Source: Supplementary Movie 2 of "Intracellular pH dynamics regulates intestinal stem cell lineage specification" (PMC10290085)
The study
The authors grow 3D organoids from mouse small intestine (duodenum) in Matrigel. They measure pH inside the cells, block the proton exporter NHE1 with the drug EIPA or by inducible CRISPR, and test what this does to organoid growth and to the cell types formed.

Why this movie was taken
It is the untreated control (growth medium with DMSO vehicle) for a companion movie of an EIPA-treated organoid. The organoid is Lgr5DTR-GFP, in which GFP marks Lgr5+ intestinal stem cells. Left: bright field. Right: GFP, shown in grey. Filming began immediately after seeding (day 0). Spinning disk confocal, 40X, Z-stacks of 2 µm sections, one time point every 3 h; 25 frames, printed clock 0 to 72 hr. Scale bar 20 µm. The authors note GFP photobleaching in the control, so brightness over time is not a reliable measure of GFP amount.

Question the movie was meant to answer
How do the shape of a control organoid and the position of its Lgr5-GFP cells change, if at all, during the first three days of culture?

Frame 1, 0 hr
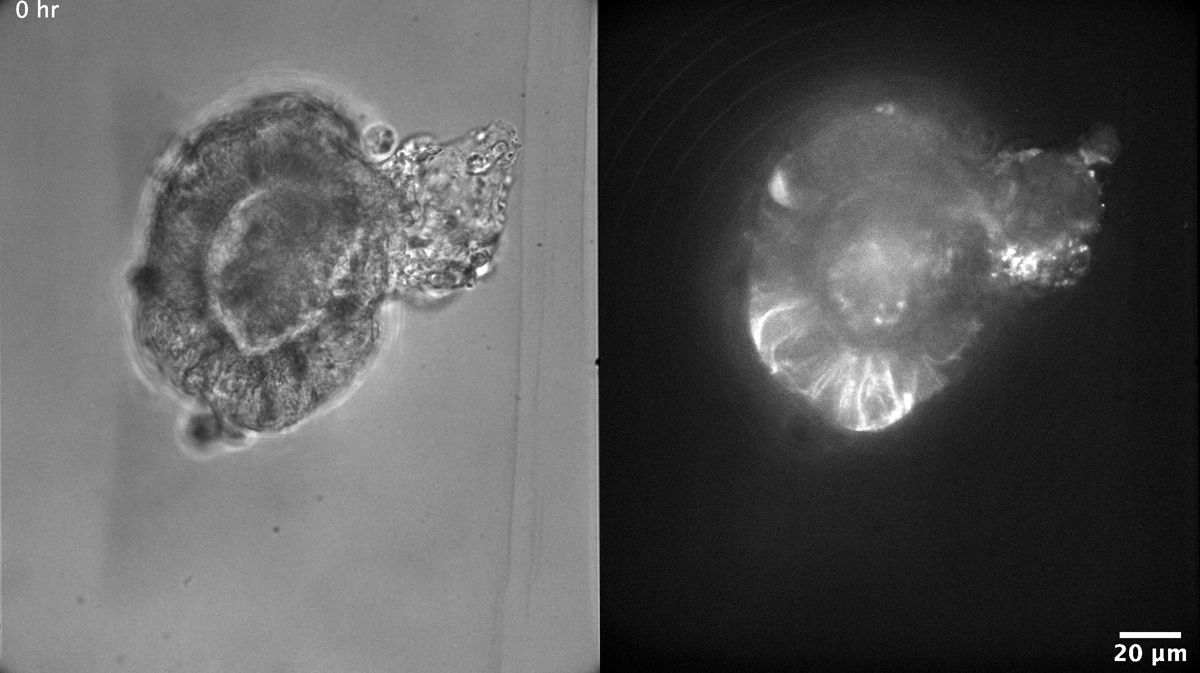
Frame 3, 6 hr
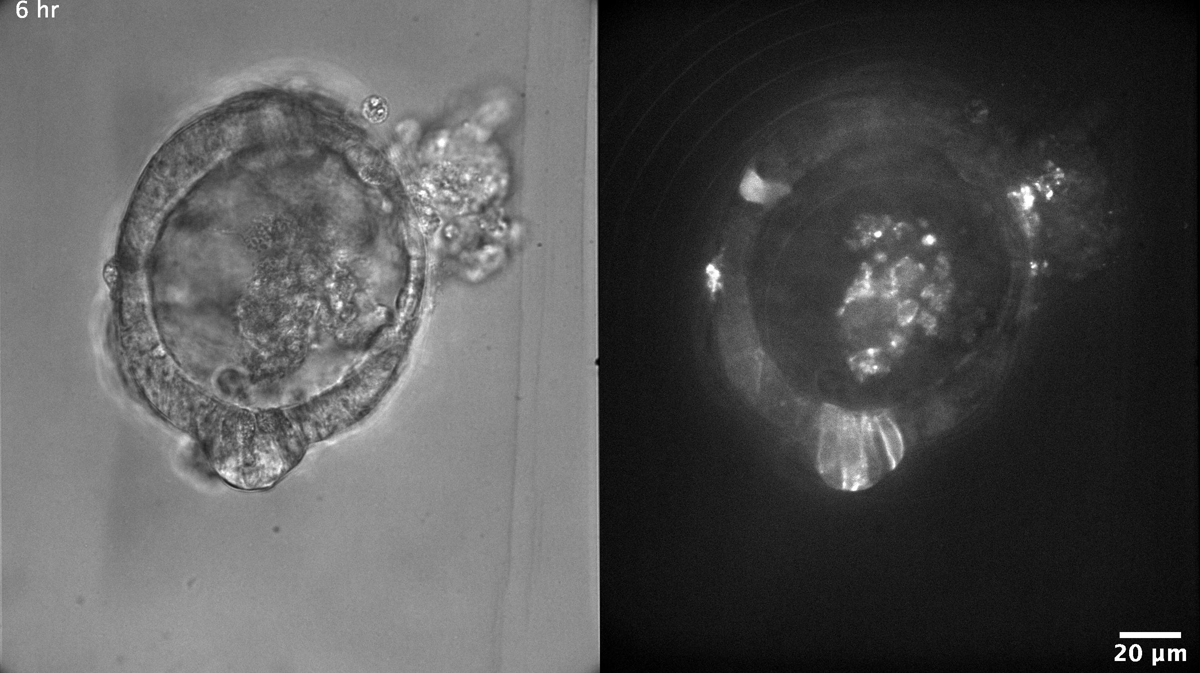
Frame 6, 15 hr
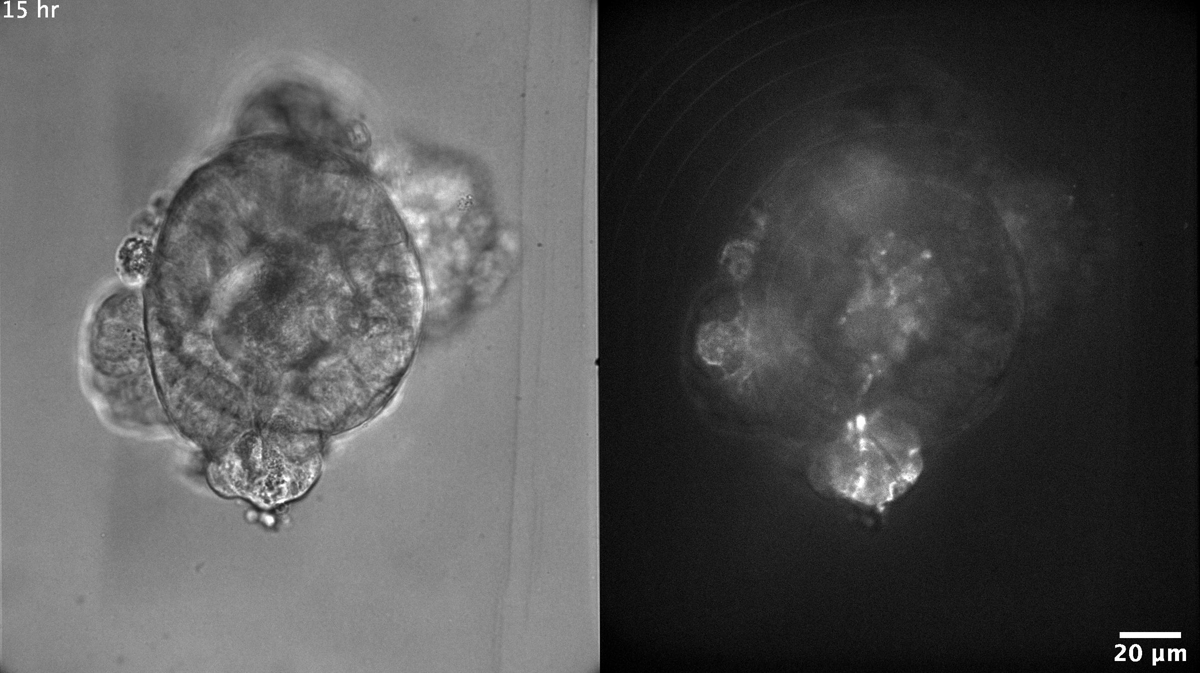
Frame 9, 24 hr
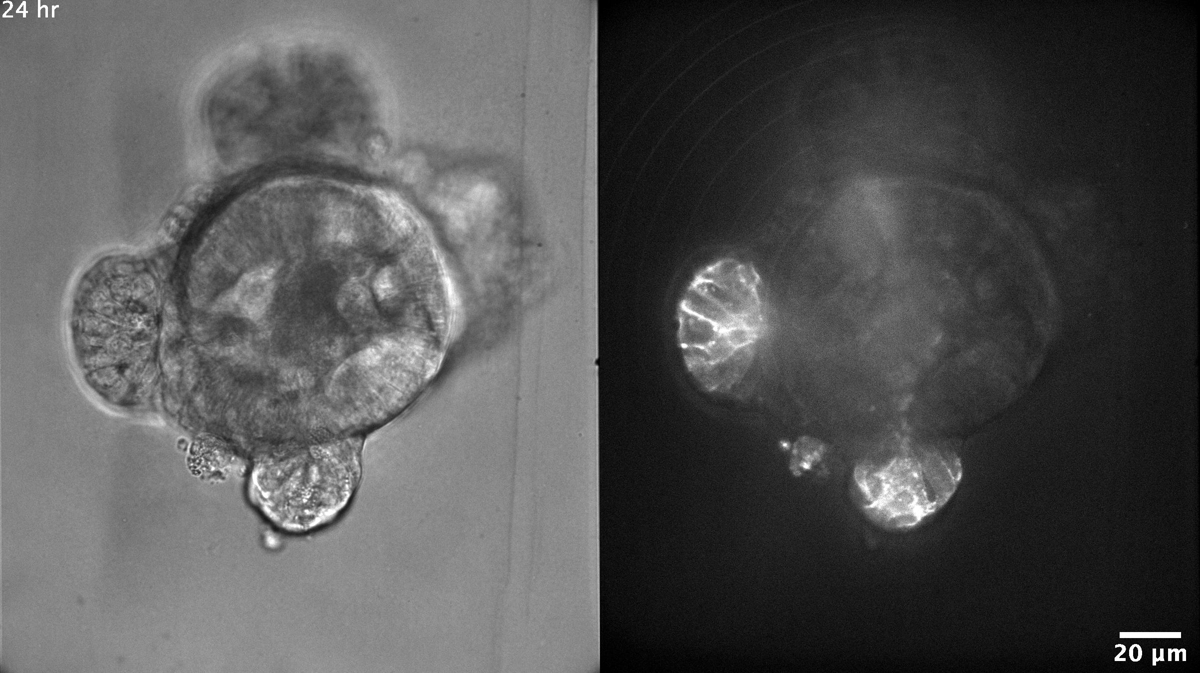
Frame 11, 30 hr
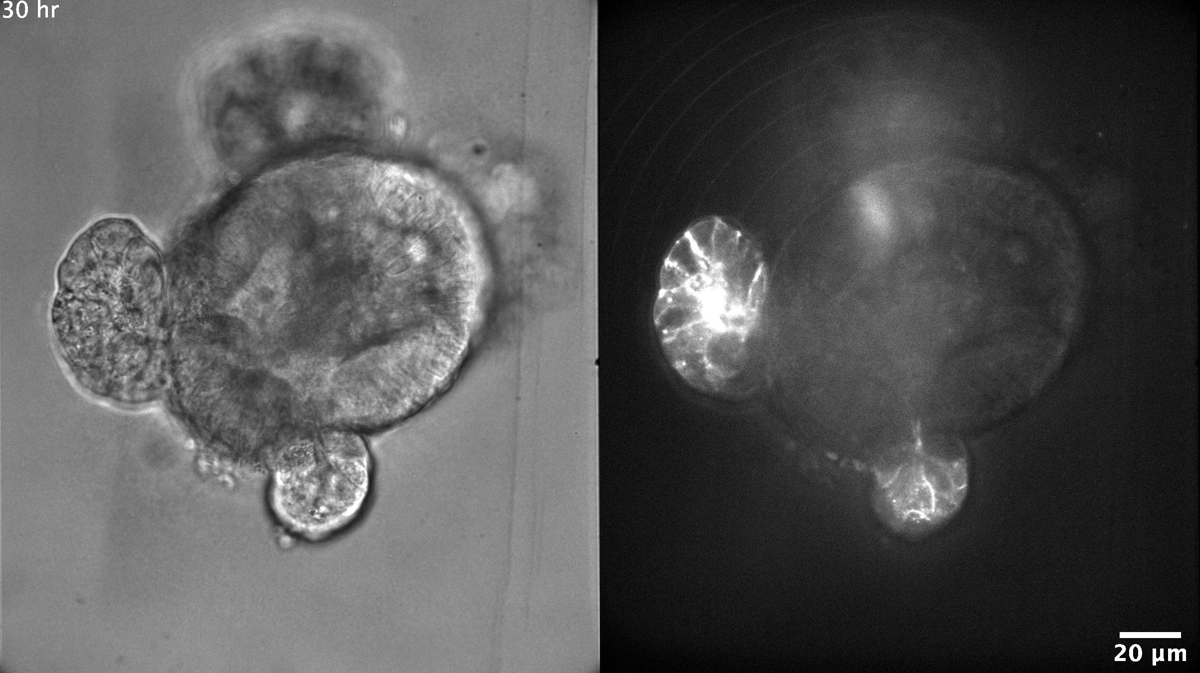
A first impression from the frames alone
The first bud forms while the body lumen is inflating. Seen: between 0 and 6 hr the body lumen widens and its wall thins, yet the GFP-positive pole stays tall, bulges basally and acquires a neck. Established in other organoids, as cited in the notes: lumen shrinkage accompanies and is required for crypt budding. Here bulging starts before the shrinkage seen at 12-15 hr. Inference: a pre-patterned stem-cell patch may bulge under pressure or through its own apical constriction, and deflation may be needed only for deepening. The polar cells may also keep a shape inherited from the crypt fragment before passage.

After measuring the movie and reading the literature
Stem-cell patch bulges outward while the organoid swells
In one untreated mouse gut organoid, a stem-cell patch present at the start bulged outward while the central cavity was still widening, and most of the narrowing of its mouth came later, as the cavity shrank.

What cannot be tested comes first: this film has one plane, 3 h steps and no readout of pressure or myosin, so it shows timing and not cause.

A passaged gut organoid often swells before its stem-cell patch becomes a crypt bud. Published mechanics link the change from an open bulge to a closed bud with loss of lumen volume. The first reader noticed that here the first bulge comes while the cavity is still widening. It does, but the word neck goes too far.

In the one control organoid the cavity's section area rose from 2126 to 5932 um2 between 0 and 6 h, then fell to 3578 um2 by 12 h. The side wall thinned from 20 to 10.5 um while the GFP-rich pole stayed 24-26 um tall. The pole tip lay about 1-2 um from the body's fitted outline at 0-3 h and 11.3 um beyond it at 6 h. Frame 1 is blurred, but frames 2-4 are sharp and carry the result, without background drift.

At 6 h the bulge is only basal: a notch on each flank, with the apical face level with the cavity floor. The patch's apical width was 29.5, 21.0, 22.3, 18.0, 11.8 and 6.9 um from 0 to 15 h. Most narrowing came as the cavity shrank, but some came at 0-3 h. This order, open bulge then closure with shrinkage, fits the bulged-to-budded account in PMC11999871 and does not contradict it.

The count is small. A bulge during enlargement was seen in 2 of 2 filmed organoids, one EIPA-treated, where body area went from 5427 to 8890 um2 and protrusion from about 3 to 28 um over 18 h, with small reversals at 9-12 h. In the control it holds for 1 of 3 buds; the other two are first clear at 12-15 h, during shrinkage. Closure with shrinkage holds for 1 of 2: EIPA cells seem, by eye, to converge on a point by 12 h while the body grows, and that bud flattened when the body shrank.

The patch was probably inherited: it is tall and GFP-rich at once, with dark granular apices, likely Paneth cells, within hours. That is inference. Fig. 2a skips the 3-15 h frames and labels the first image 6 h; the text passages read do not discuss lumen size. The Supplementary Information PDF was not opened.

Two key papers could not be opened, so novelty is scored low.

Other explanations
1. Active wedging by apical constriction in the patch alone, lumen changes incidental (about 30%). For: tall wedge-shaped cells; the apparent closure in EIPA without shrinkage; apical width 29.5 to 21.0 um at 0-3 h (blurred frame); PMC11999871 says its earlier modelling makes deflation not strictly necessary if apical constriction is strong. Against: apical width did not fall at 3-6 h (21.0 to 22.3 um), when the bulge appears. No myosin data.
2. Re-exposure of an old bud that was compressed or out of section (about 15%). For: frame 1 is off-focus; Fig. 2a labels the movie's 0 h image 6 h, so some growth may precede the film. Against: no bulge past the outline at 0-3 h beyond about 2 um; the change is seen in sharp frames 2-4. Needs the full stack, which is not available.
3. Focus or rotation artefact producing both lumen gain and bulge (about 5%). For: debris drifts out of focus. Against: outer size, wall and notch change together in sharp frames, and a bulge with body growth recurs in Movie 3.

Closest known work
Nearest opened: PMC11999871 (Nature Physics 2025), passages in checks. Same: bulged crypts belong to swollen organoids, budded ones to shrunken lumens; volume reduction is needed at the bulged-to-budded step; inflation after budding does not reopen crypts; earlier modelling makes deflation not strictly necessary if apical constriction is strong. Differs: its videos start at day 3-3.5 and its perturbed organoids are plated as single cells, and inflating bulged crypts opened them. Left as new: the first bulge of a passaged fragment on film during lumen widening (1 control), and apparent closure during body growth (1 EIPA organoid, by eye).
PMC7644937 (review), opened: apical constriction and hinge cells; no lumen timing in the passages returned.
PMC9388485, opened: lumen segmented over time; no such claim in the passages returned.
PMC12164025: search opening only.
PMC7611267 (Yang 2021) and PMC8419000 (Tallapragada 2021, inflation-collapse dynamics): tried, not in the open collection. Either may already report this.

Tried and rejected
A neck at 6 h: rejected; only a basal notch, apical surface level with the lumen floor. Frame duplication or stage drift as the cause: rejected for frames 1-4. Frame 1 lumen area as exact: rejected, off-focus. Movies 1 and 4 as replicates: rejected, crypts already exist. EIPA protrusion at frame 1: ambiguous sign, poor ellipse fit. Pole-tip distances are unsigned fits, so values of 1-3 um mean no clear bulge. GFP brightness: not used, because of bleaching. GFP width at mid and basal depths: no consistent trend.
Not run: 3D volume, pressure and myosin tests (no data); EIPA lumen area and apical width; Movie 5; Supplementary Information PDF (call limit).

